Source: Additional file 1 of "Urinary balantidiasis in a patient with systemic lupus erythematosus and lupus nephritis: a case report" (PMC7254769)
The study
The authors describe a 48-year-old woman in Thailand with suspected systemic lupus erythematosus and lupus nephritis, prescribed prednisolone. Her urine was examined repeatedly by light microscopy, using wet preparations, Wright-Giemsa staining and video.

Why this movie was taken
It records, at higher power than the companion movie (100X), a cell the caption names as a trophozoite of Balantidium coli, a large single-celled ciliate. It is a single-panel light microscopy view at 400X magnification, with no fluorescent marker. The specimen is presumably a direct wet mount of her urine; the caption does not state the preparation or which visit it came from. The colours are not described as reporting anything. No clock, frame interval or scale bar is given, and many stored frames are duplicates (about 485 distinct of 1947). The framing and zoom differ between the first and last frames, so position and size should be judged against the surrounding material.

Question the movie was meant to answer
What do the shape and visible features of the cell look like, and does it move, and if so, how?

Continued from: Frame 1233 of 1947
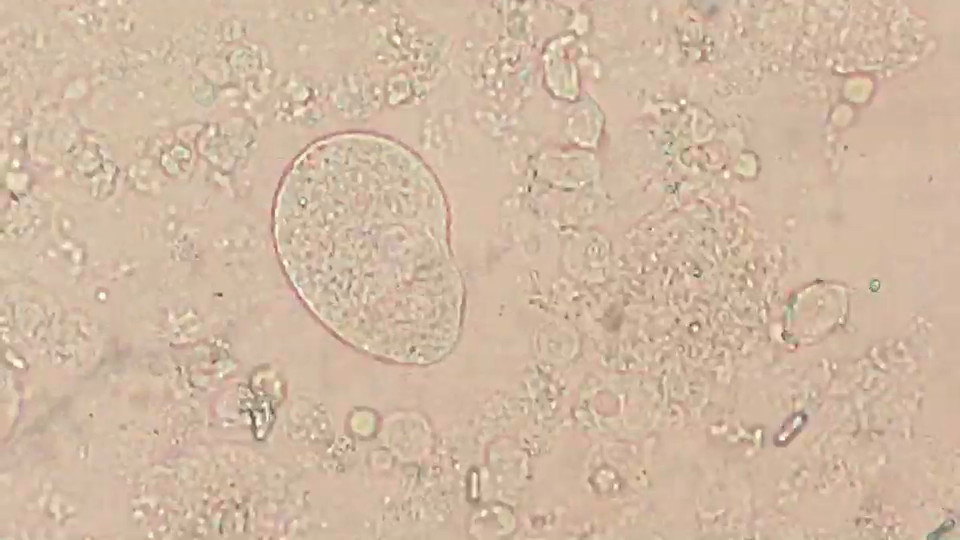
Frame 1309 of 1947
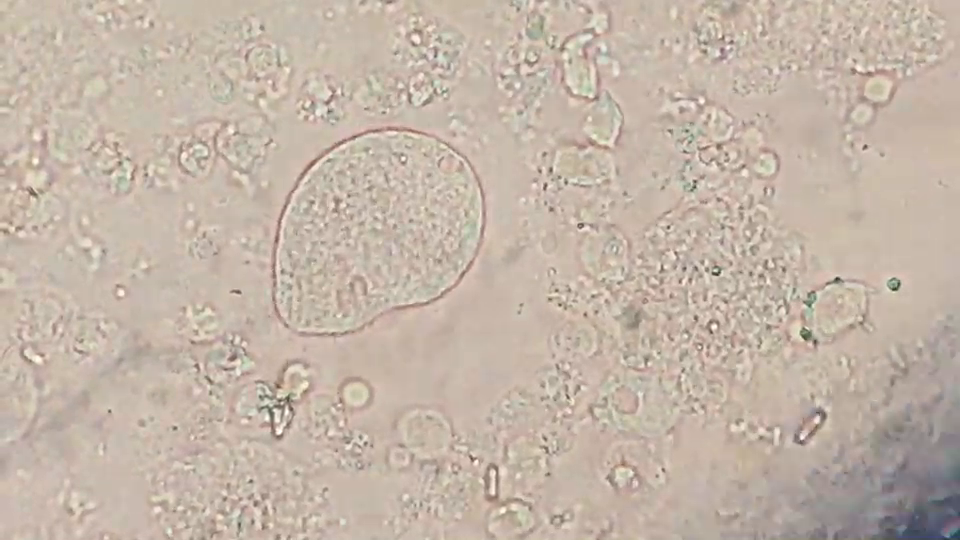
The cell continues the same pivot instead of converting it into a glide. Its lobe sweeps roughly another 75 degrees in the same direction, fastest midway and slowing toward the end. The centre shifts by less than a tenth of the cell's length, and the broad end swings the opposite way, so the axis now lies nearer mid-body than in earlier rear-centred turns. Unbalanced ciliary thrust on opposite sides would produce this; cilia remain unresolved.

A small round cell below the swept lobe then slips toward it, mostly late, while neighbouring rods and clumps keep their arrangement. Because the lobe is not pushing it that way, this favours a local ciliary or wake current, though a passive drift is possible. It is not ingested.

The bean reads as a pear again, but the notch keeps its place nearly two fifths of the way back from the tip and the outlined area hardly changes, so flexing is slight and the cell has not rolled over. Streaks and a small elongated outline appear in the lobe beside the notch, fitting an oral cavity, though a vacuole is possible and Colpoda is not excluded.

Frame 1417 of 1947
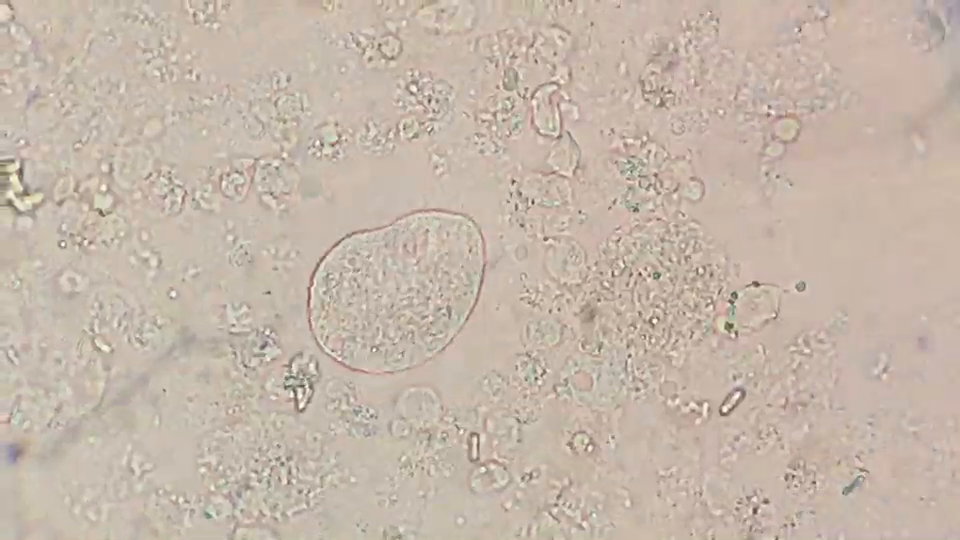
The cell sustains its pivot and swings its front through another half-turn, about 185 degrees, always away from the notched side. With the two earlier sweeps it has now turned almost a full circle without converting to a forward glide. Such persistent circling suggests a lasting imbalance of ciliary thrust, perhaps with confinement. A prolonged avoiding response is also possible, because in Paramecium a very strong one can end in a complete circle [PMC8208649]; cilia remain unresolved. Against stationary debris, its centre also slips about a quarter of its length, mostly late and roughly rear-first, so weak ciliary reversal is possible.

The small loose round cell is carried around behind the sweeping lobe, blurs as it leaves the focal plane, then slows near a row of fixed cells. This strengthens the case for a local current made by the turning body or its cilia.

The notch stays on the same side, so the cell turns in the plane without rolling over. Pear becomes bean again, and oblique streaks travel with the notch, as a fixed oral groove would; Colpoda still fits.

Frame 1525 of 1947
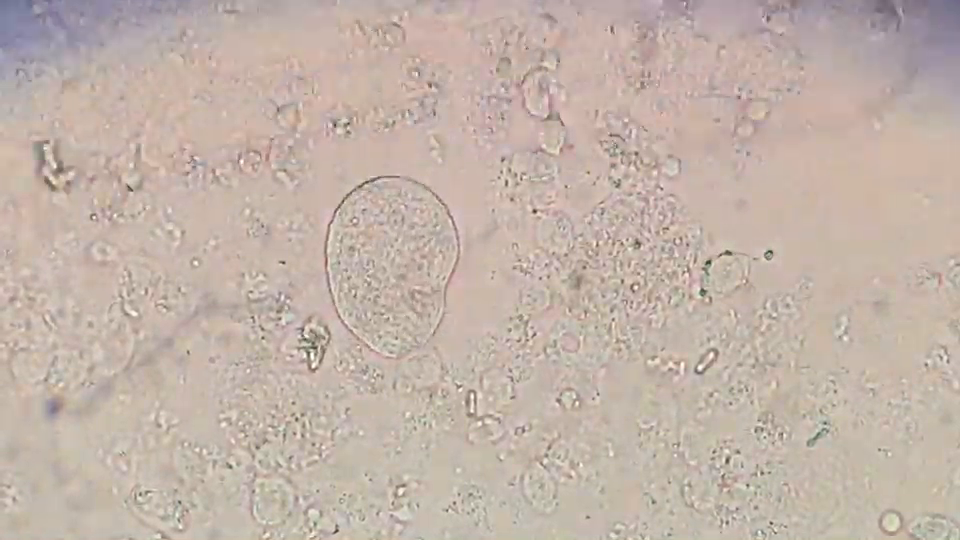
The cell continues the same pivot through roughly another 110 to 120 degrees, always away from the notched side, completing more than a full circle since it left its resting place. The lobe turns fastest in the first half and then slows as its tip comes down beside small round cells near the rod. Allowing for the slight zoom out, its centre shifts by only about 5 percent of its length against debris that stays put, so the earlier rear-first slip does not continue. Repeated turning of one handedness with almost no travel strengthens the case for a lasting imbalance of ciliary thrust. The slowing could come from contact with the small cells or from weakening ciliary beating; cilia remain unresolved.

Through mid-turn, several short parallel streaks show clearly at the notch and rotate with it. This is the best support so far for a fixed oral groove with its ciliature, though Colpoda also has one. No particle is seen entering, and the boundary stays intact.

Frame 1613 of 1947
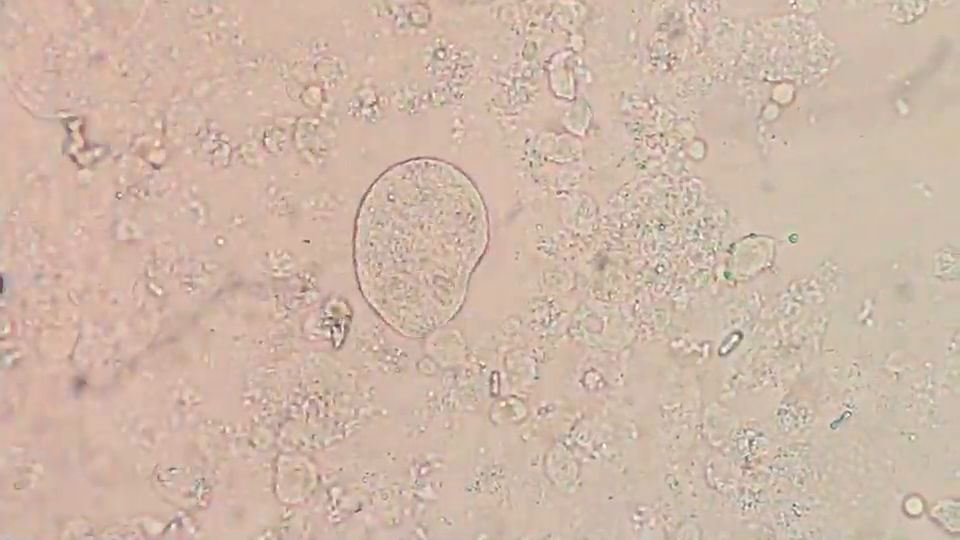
The cell has stopped pivoting and rests with its narrow lobe against the small round cells near the rod, much as it has stalled at earlier contacts with its lobe. Measured against the rods and clumps, its position changes by no more than about 3 percent of its length, close to measurement error, and the notch keeps nearly the same direction throughout. Contact may be holding back weak thrust, or the cilia may have reduced their beating, perhaps as a contact response. With no cilia resolved, the two remain inseparable, but the neighbours at the tip are not visibly pushed or drawn along, so any remaining force is small.

The notch looks a little deeper by the end, from slight flexing, rolling or changed contrast. Short streaks persist in the lobe beside it, again consistent with a fixed oral groove, and no particle is seen entering. As the lighting edge passes, the cell shows no visible turn or withdrawal, and its boundary stays intact.

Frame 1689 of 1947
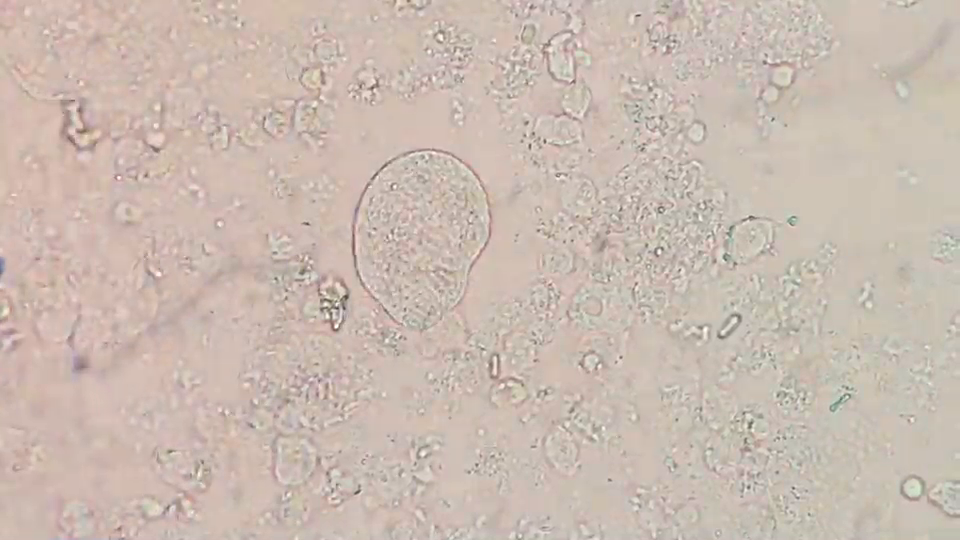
The cell leaves its rest for a very slow forward creep, its narrow lobe pressing further in among the small round cells. Measured against rods and clumps that keep their arrangement, it gains only about 5 to 6 percent of its length, gradually and along the line of the lobe, with almost no turning. One round cell that lay just ahead of the tip now sits more beside it, because the lobe has advanced while that neighbour held its place. The preceding pause was therefore not a complete shutdown. Weak thrust against an obstruction is the likeliest reading, as in the earlier creep, although cilia are unresolved and a small local current remains possible at this speed.

The notch sharpens and the lobe tapers more distinctly, probably by slight rolling or flexing, perhaps aided by contact. Oblique streaks stay in the lobe beside the notch for much of the interval, again fitting a fixed oral groove. No particle is seen entering, and the boundary remains intact.

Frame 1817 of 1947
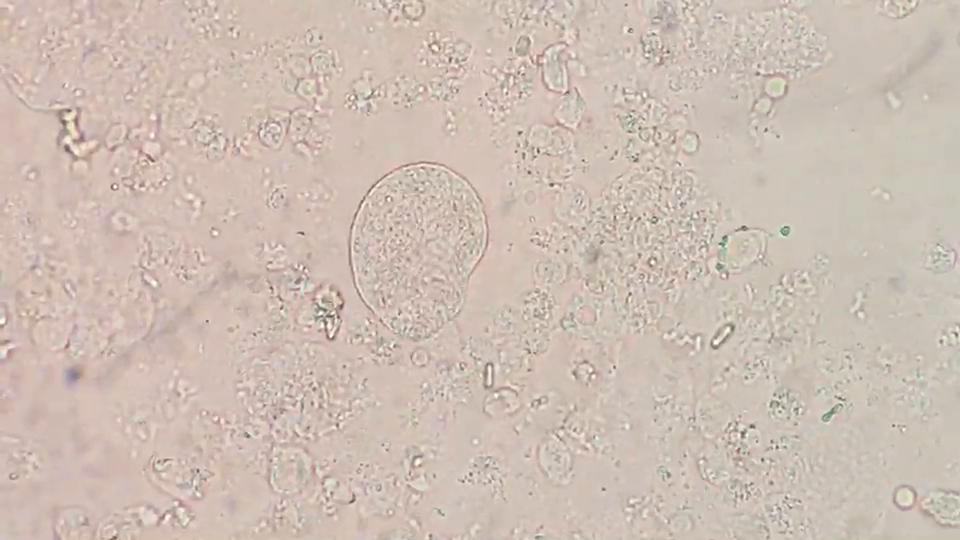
The cell has stopped its forward creep and is again nearly at rest, with its narrow lobe still lodged among the small round cells. Measured against rods and clumps that keep their arrangement, it shifts by only about 2 to 3 percent of its length, slightly toward the notched side, which is near measurement error. It shows no clear turn or retreat, so this contact has not yet been followed by the backing and pivoting seen after the first obstruction. Blocked weak thrust and reduced ciliary beating remain equally possible, because no cilia are resolved and the neighbours are not visibly displaced.

The tapered lobe becomes blunter and rounder, while the notch stays on the same side. Pressure from the neighbours could flatten the tip, or the body could be rolling or flexing slightly. The streaks beside the notch are less distinct, so they add nothing about an oral groove, and a faint paler area near the notch cannot be identified. The boundary stays smooth and the cytoplasm granular, with no sign of lysis or encystment.

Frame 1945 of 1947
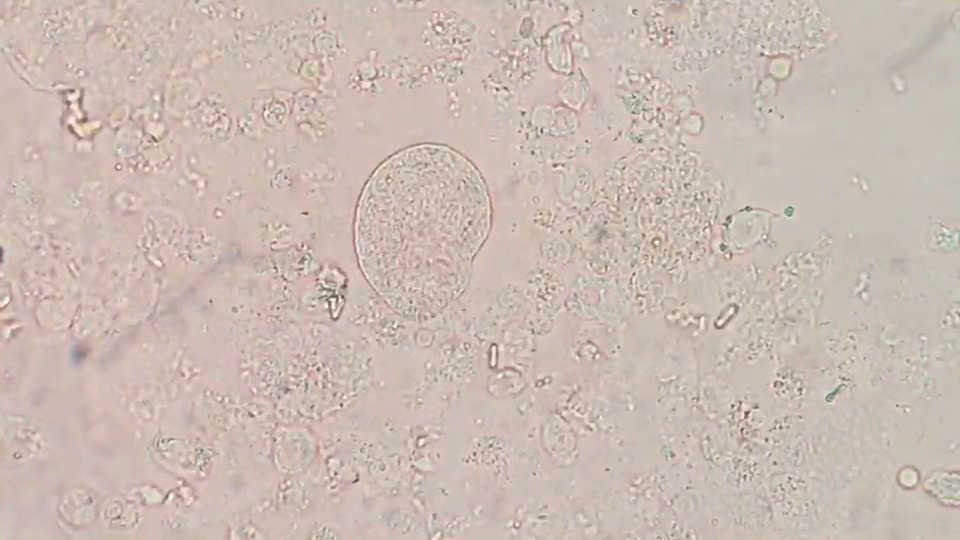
The cell ends the movie at rest, with its narrow lobe still lodged among the small round cells. Against the nearby rods and clumps, it moves by no more than about 1 percent of its length, and neither its heading nor the side of its notch changes. The two earlier obstructions that stalled its travel were each followed by backing and a pivot, the second only after a long push. This last contact has produced neither within the movie, so avoidance is not immediate on contact. Blocked thrust and reduced ciliary beating remain inseparable.

The shadow crossing the cell provokes no visible turn or withdrawal. The raised, rounder look under oblique light is optical, and the same outline, intact boundary and granular cytoplasm return afterward.

Overall, this is a live, bean-to-pear-shaped cell that alternates rest, slow creep and pivoting, probably driven by cilia, and it ends within a few percent of its length of where it began. The notch and streaks fit an oral groove set back on one side, but without resolved cilia or a macronucleus the movie supports a ciliate without proving Balantidium or excluding Colpoda.

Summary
One large, slightly flexible cell alternates rest, slow creeping and turning within a small space in crowded sediment. Ciliates swim by coordinated beating of ciliary rows, and uneven beating turns the body; that is the likely motor here, but it is inferred because no cilia are resolved. With no clock, times are frame numbers. The cell turned almost in place (frames 1–225), moved off and glided briefly with its narrow lobe first (225–361), then stalled, backed up by about a quarter of its length and swung away from small cells (361–541). It then crept steadily into a second group of small cells (541–1121), pushing them aside, at a pace that fell but did not stop through the interrupted lighting. After a brief rest it backed out and pivoted through about one and a quarter circles (from about 1160 to 1525), paused, crept slightly (1613–1689) and ended at rest, within a few percent of its length of where it began. Its outline shifted reversibly between bean, pear and egg, but its outlined area stayed within about 5 percent in clear views, so it flexed slightly; the boundary stayed intact. No ingestion, division, encystment or lysis was seen.

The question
The movie answers this partly. Overall shape is clear: a large, smooth-edged, granular cell, about 1.4 times as long as wide, with a narrower lobe and one notch (frames 1, 469, 1417, 1945). It clearly moves by itself, because it turns, advances and backs up while debris keeps its arrangement (81–541, 1160–1525), and it shoves neighbours that partly move back when it leaves (633–1217). Mostly it pivots; travel is short and slow, usually with the lobe leading. How it generates force is not shown. Streaks travelling with the notch fit an oral groove (best in 129–225 and 1417–1525), but no cilia, macronucleus or contractile vacuole is identified. The notch sits between about three tenths and two fifths of the way back from the lobe tip. If the lobe is the front, that resembles the side cleft of *Colpoda*, described about a third of the way back in a urine case [PMC8229052], more than the apical vestibule of *Balantidium* [PMC3610628]. A ciliate is the best-supported reading; *Balantidium* is not proven, and *Colpoda* remains a serious alternative.

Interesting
1. The cell's large turns all go away from its notched side, and the notch stays on the same side of the lobe in all the clear views. It therefore did not visibly roll over, unlike many free-swimming ciliates. Flattening, confinement or crawling on the glass could explain this. In *Paramecium* the avoiding turn is also described as going away from the oral groove [PMC8208649], so the turning could follow from body structure. Confidence is high for the handedness and moderate for the cause; a deeper chamber with high-speed phase or interference contrast would test it.

2. Contact gives different outcomes: backing and turning soon after one obstruction (361–541), the same only after a long push at the next (541–1233), and rest at the last (1689–1945). A graded avoidance response, neighbours that yield differently, or spontaneous changes in beating could explain this. Confidence is low with one cell; repeated microneedle touches while imaging cilia would separate them.

3. A loose small cell moved toward the lobe tip against its sweep (81–165) and later followed the turning lobe (1233–1417) while other material stayed put, suggesting a local current from cilia or the moving body. Confidence is moderate for the current and low for feeding. Tracer beads could map the flow, and nuclear staining plus DNA sequencing of the cell could settle its identity.

